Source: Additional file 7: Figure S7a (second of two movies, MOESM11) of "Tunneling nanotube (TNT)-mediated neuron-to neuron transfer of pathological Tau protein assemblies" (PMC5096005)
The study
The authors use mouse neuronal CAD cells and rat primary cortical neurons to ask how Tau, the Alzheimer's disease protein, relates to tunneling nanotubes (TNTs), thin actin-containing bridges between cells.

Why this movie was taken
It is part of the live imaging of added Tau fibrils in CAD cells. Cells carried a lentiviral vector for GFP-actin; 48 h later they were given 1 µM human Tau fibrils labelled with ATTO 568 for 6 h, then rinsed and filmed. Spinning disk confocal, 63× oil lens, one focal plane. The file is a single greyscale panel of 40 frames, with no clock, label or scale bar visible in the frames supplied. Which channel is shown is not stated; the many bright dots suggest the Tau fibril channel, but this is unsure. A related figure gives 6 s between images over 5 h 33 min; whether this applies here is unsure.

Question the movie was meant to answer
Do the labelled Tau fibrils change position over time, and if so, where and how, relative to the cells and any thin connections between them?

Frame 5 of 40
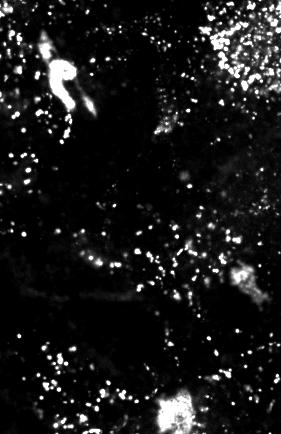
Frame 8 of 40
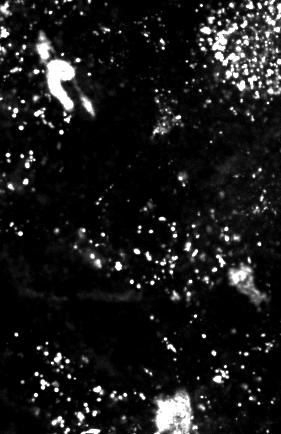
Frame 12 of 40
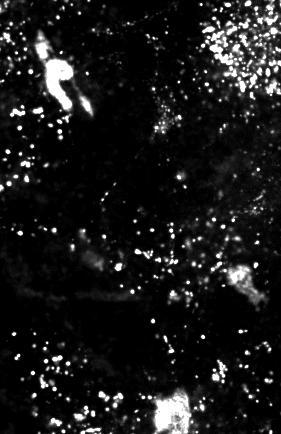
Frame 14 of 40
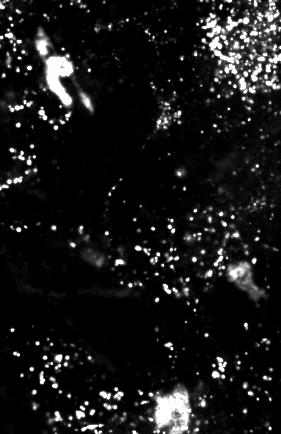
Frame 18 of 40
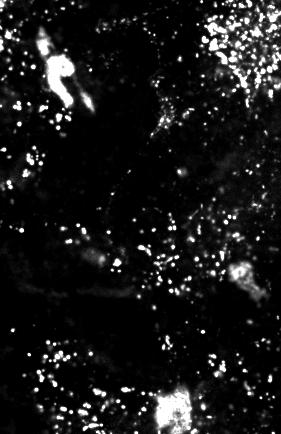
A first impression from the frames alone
A straight file of fine, spaced Tau dots may mark a second thin connection below the neck. Frames: a few small, faint dots line up below the far-end cluster. They are hinted at in early frames and clearest in about frames 26 to 31, where they form a narrow, nearly vertical column toward the cell or mass below. They are finer than the vesicles in the neck, and the column is one dot wide. The notes explain the neck but not this column. Inference: it could be a nanotube, a retraction fibre or a filopodium carrying small or surface-bound Tau. If it is a bridge, the field holds a second route between cells.

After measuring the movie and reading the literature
File of Tau dots lies in broad contact
A short line of faint Tau dots is real for about five frames of one recording, but the same movie's actin colour shows it inside a wide actin-filled zone where cells meet, with no separate thin bridge visible.

What cannot be tested comes first: there is one focal plane and no membrane marker, so nobody can say from these files whether anything lies above the cell edges or is open to both cells. Everything below concerns one file of dots in one field.

The first reader saw fine Tau dots lined up below the neck and suggested a second thin connection. The check that the reader asked for was available: MOESM10 is the same recording with GFP-actin, matching frame for frame, and Fig. S7a shows the same field.

The dots are real. After correcting jitter, three lie in line in 5 of 5 frames from 26 to 30, about 5 um long on an estimated scale. Only 0.1-0.25% of random windows look as good, though the place was picked by eye. A dot at the lower end is found in 38 of 40 frames; the upper two rise at about 4 um/min; earlier dots come and go. 'Frames 5 to 31' is too generous.

Actin argues against a separate bridge. Through the column, actin is broad (at least 68 px) in 40 of 40 frame-and-row measurements. The known nanotube is never that broad, 0 of 200, and reads 1-15 px in 163 of 200, so the measure can see a thin bridge. Actin is above the empty gaps at 15 of 15 dot positions, and no thin ridge marks the upper file in 20 measurements. Against my reading, the upper dots sit in a local dip between two fans, and 7 of 20 lower measurements show a small ridge inside the broad mass.

The best explanation (85%) is that Tau dots cross a wide, changing contact zone and line up briefly. Whether they are vesicles or surface-bound, and whether actin flow or motors move them, is untested. Their speed fits actin flow of 1-5 um/min, cited in PMC2518865, and also the paper's 2.83 +/- 1.99 um/min for Tau in nanotubes, so it decides nothing. A single fibre along the seam (10%) or a hidden nanotube (4%) remains possible.

There is no independent repeat. In the neuron movies a dotted Tau line does follow a thin strand across a dark gap, which is the appearance missing here. The paper analyses only the upper nanotube. What is left is a caution: in a Tau-only panel, a row of dots does not by itself show a bridge.

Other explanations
1. Second nanotube. For: file one dot wide; 2 of 3 dots move the same way at ~4 um/min, within the spread of the paper's 2.83 +/- 1.99 um/min. Against: broad actin in 40/40 measurements, thin profile in 0/40, no upper ridge in 20; the lowest dot stays put. About 4%.
2. One discrete filopodium, retraction fibre or seam between the fans carrying the dots. For: upper dots lie between two fans; alignment is unusual; surface particles ride actin retrograde flow, cited as 1-5 um/min (PMC2518865); 7/20 lower ridges. Against: no single fibre under the upper file; actin flow not readable here. About 10%.
3. Noise, compression, drift or repeated frames. Against: three dots in 5/5 frames after registration, and successive frames all differ. About 1%.

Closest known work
Nearest: PMC5096005 (source; passages, figures and movies opened). Same recording, with Tau dots moving in the upper nanotube; the actin panel for the lower zone is printed. Differs: lower file not analysed.
PMC2518865 (passages opened): particles bound to filopodia/retraction fibres travel in lines toward the cell body with actin retrograde flow, 2.2 um/min. Differs: virus particles, HeLa, flow tested with drugs.
PMC8291706 (passages opened): alpha-synuclein fibrils shift lysosomes to the periphery of CAD cells. Differs: other protein.
PMC7721367 (passages opened): Tau aggregates spread by contact and lie in nanotubes. Differs: no comparable file.
PMC5180355 (abstract opening in search only): filopodia and nanotubes differ.
Left as new: only the unreported description of one short-lived file; no new biology.

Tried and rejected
One persistent file over frames 5-31: the dot lists show it clearly in 26-30, weaker on either side.
Random-window test as proof: the column was picked by eye; the nanotube control needed optimised placement while the first coarse try read 0.
Actin flow speed from kymographs: not readable.
First width measure used frame-averaged actin, which could blur a thin strand; replaced by per-frame widths, same result.

